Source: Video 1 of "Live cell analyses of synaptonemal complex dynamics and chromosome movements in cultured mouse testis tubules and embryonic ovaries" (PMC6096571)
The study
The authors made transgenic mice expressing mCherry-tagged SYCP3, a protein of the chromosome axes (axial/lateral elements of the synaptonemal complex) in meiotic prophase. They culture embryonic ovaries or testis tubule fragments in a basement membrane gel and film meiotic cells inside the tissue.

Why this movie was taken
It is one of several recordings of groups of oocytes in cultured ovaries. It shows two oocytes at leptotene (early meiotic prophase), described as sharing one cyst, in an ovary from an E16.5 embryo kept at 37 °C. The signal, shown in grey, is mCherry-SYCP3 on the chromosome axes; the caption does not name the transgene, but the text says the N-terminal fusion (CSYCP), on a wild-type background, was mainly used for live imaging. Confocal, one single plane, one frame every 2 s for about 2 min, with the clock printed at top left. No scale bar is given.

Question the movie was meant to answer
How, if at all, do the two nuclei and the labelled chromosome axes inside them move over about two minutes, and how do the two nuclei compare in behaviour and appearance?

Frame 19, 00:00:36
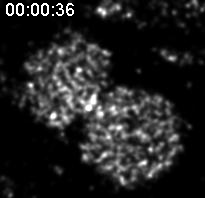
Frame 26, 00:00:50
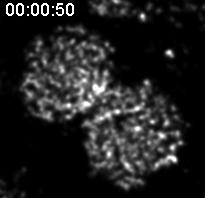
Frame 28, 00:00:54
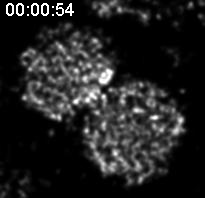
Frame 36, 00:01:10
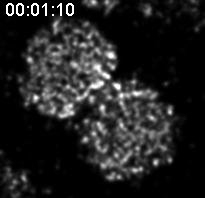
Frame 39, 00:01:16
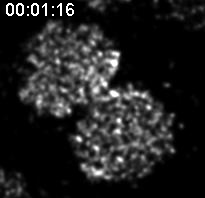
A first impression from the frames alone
One nucleus of the pair makes a large burst turn of about 100 degrees while its neighbour mostly rocks. Seen: between 0:46 and 1:06 the lower nucleus's SYCP3 pattern, interior and rim together, turns about 100 degrees anticlockwise in bursts with a pause near 0:58-1:02. The upper nucleus turns far less. From 1:38 to 1:48 the lower nucleus turns back about 30 degrees. Known: dynein acting through SUN1/KASH5 on envelope-attached telomeres can turn meiotic nuclei, and fetal germ-cell nuclei rotate at variable speed and in several directions (PMC13226715). Inference: if the two cells share cytoplasm, force must still be set locally, for example by each nucleus's own microtubules or by how many telomeres are attached. Two cells could match in stage and differ in motor engagement.

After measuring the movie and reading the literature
One egg nucleus spins further than its neighbour
In one pair of touching mouse egg-precursor nuclei, one turned about 100 degrees in 20 seconds in the image plane while its partner turned about 20 degrees the same way, but a single optical slice cannot show whether the partner was also tilting out of view.

In early meiosis, chromosome ends on the nuclear envelope are pulled by the cytoskeleton and the whole nucleus can turn. Two limits come first: a single optical slice cannot measure rotation in three dimensions, and the movie has no label for motors, microtubules, telomeres or cell bridges. The proposed mechanism is therefore untested.

What is seen is one event in one pair. Between 0:46 and 1:06 the lower nucleus turns 104 degrees anticlockwise, with a pause at 0:58-1:02. Rim and interior agree (100 and 88 degrees); synthetic turns are recovered within 2 degrees; random signs on the same steps give so long a run in 0.4% of trials. The size of the second burst is uncertain by about 10 degrees, because longer-interval registrations disagree with the summed steps in 4 of 17 cases. About 35 degrees are turned back at 1:38-1:48. The line between the nuclei stays still during the burst, so the pair did not swing.

The touching partner turns 22 degrees in the same window and in the same direction, and longer intervals agree in 17 of 17. Masking its bright contact patch gives 46, but 24 of these come from one step at the null level.

Several results limit the claim. Strong asymmetry appears in 1 of 5 successive 20 s windows; in three of them the nuclei turn by similar small amounts. Step-to-step correlation is near zero, but over 10 s it is 0.31, inside a chance range so wide that moderate coupling would be missed. The partner's interior matches slightly worse and slips more during the burst, as tilting would give. No burst of this size appears in Videos 2 and 3, although Video 2's partners also turn unequally, -90 and -32 degrees.

The simplest account is ordinary intermittent rotation caught in one nucleus. Microtubule dependence is known in spermatocytes and KASH dependence in ovary-derived meiocytes; neither was tested here.

The source paper plots single zygotene oocytes with fast spells and a reversal of about 100 degrees over some 50 s, up to about 6 degrees/s. It compares partners for bouquet timing only (Figs 6 and S6). A later study reports speed variation among fetal germ-cell nuclei. What remains new is a side-by-side measurement of one leptotene pair. Fast volumes of many pairs would decide whether partners rotate independently.

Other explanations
(1) The partner turned about an axis in the image plane. For: its interior scores are lower in the window (0.45 against 0.50) and slip more against its rim (2.9 against 2.2 px). Against: full-disc scores are no lower inside the window at any lag (0.46/0.46, 0.43/0.41, 0.39/0.36). Likelihood that it removes most of the asymmetry: 0.3.
(2) Both nuclei share one drive with unequal response. For: same sign in the window (+104 and +22) and smoothed correlation 0.31; against: that correlation lies inside the chance range and the step correlation is near zero. Likelihood 0.2; not excluded.
(3) Chance: both nuclei have the same intermittent statistics and one was caught in a burst. Not separable from a lasting difference with one event; in 3 of 5 windows the nuclei turned by similar small amounts, within 4 degrees. Compatible with the best explanation; it removes the need for different motor engagement.
(4) Lower turn is tilt, not spin. Against: rim and interior agree. For some added tilt: its lag-3 scores fall in the window (0.32 against 0.37). Likelihood as the main cause 0.05.
(5) Swing or drift of the pair: pair axis changes by about 2 degrees in the burst. Under 0.03.
(6) Registration held to zero by the upper nucleus's bright contact patch: masked control turns of 0-24 degrees were recovered exactly; the masked sum is 46, or 22 without one null-level step. Under 0.1.
(7) Gear-like contact coupling predicts opposite signs: the signs in the burst are the same. Under 0.05.

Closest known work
Nearest: PMC6096571 (source, opened): single zygotene oocytes rotate at variable speed with spells and reversal; left as new is one leptotene pair with both partners measured together, and steps above its plotted 6 degrees/s.
PMC13226715 (opened): fetal germ-cell nuclei rotate with cell-to-cell speed variation and in many directions at 10 s intervals; the passages read do not compare cyst partners.
PMC4263375 (opened): unidirectional rotation at leptotene/zygotene and pachytene in mouse spermatocytes, microtubule dependent; dissociated male cells.
PMC13596425 (opened, preprint): rotation in leptotene/zygotene mouse meiocytes, lost with dominant-negative KASH; no partner comparison in the passages read.
Abstracts only: PMC8656277 (yeast, pauses and rapid runs) and PMC11252379 (Arabidopsis, uncoordinated centromere movement).

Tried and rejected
360-degree search on the upper nucleus: false jumps of -78 and 150 degrees at null-level scores, so the range was limited to 70 degrees. Interior angle of the upper nucleus: at null level. Interior slip as a tilt measure: suggestive only. Gear coupling: not supported. Claim of independence from correlation: withdrawn, since the smoothed test has too little power in 2 min. The 2:1 contrast from the masked upper nucleus: depends on one null-level step. Automatic circle fits hit their radius limit, so fixed radii and a translation search were used. Video 2 circles off-centre. Searches for independent rotation of cyst partners found none, in titles and abstracts of open papers only.

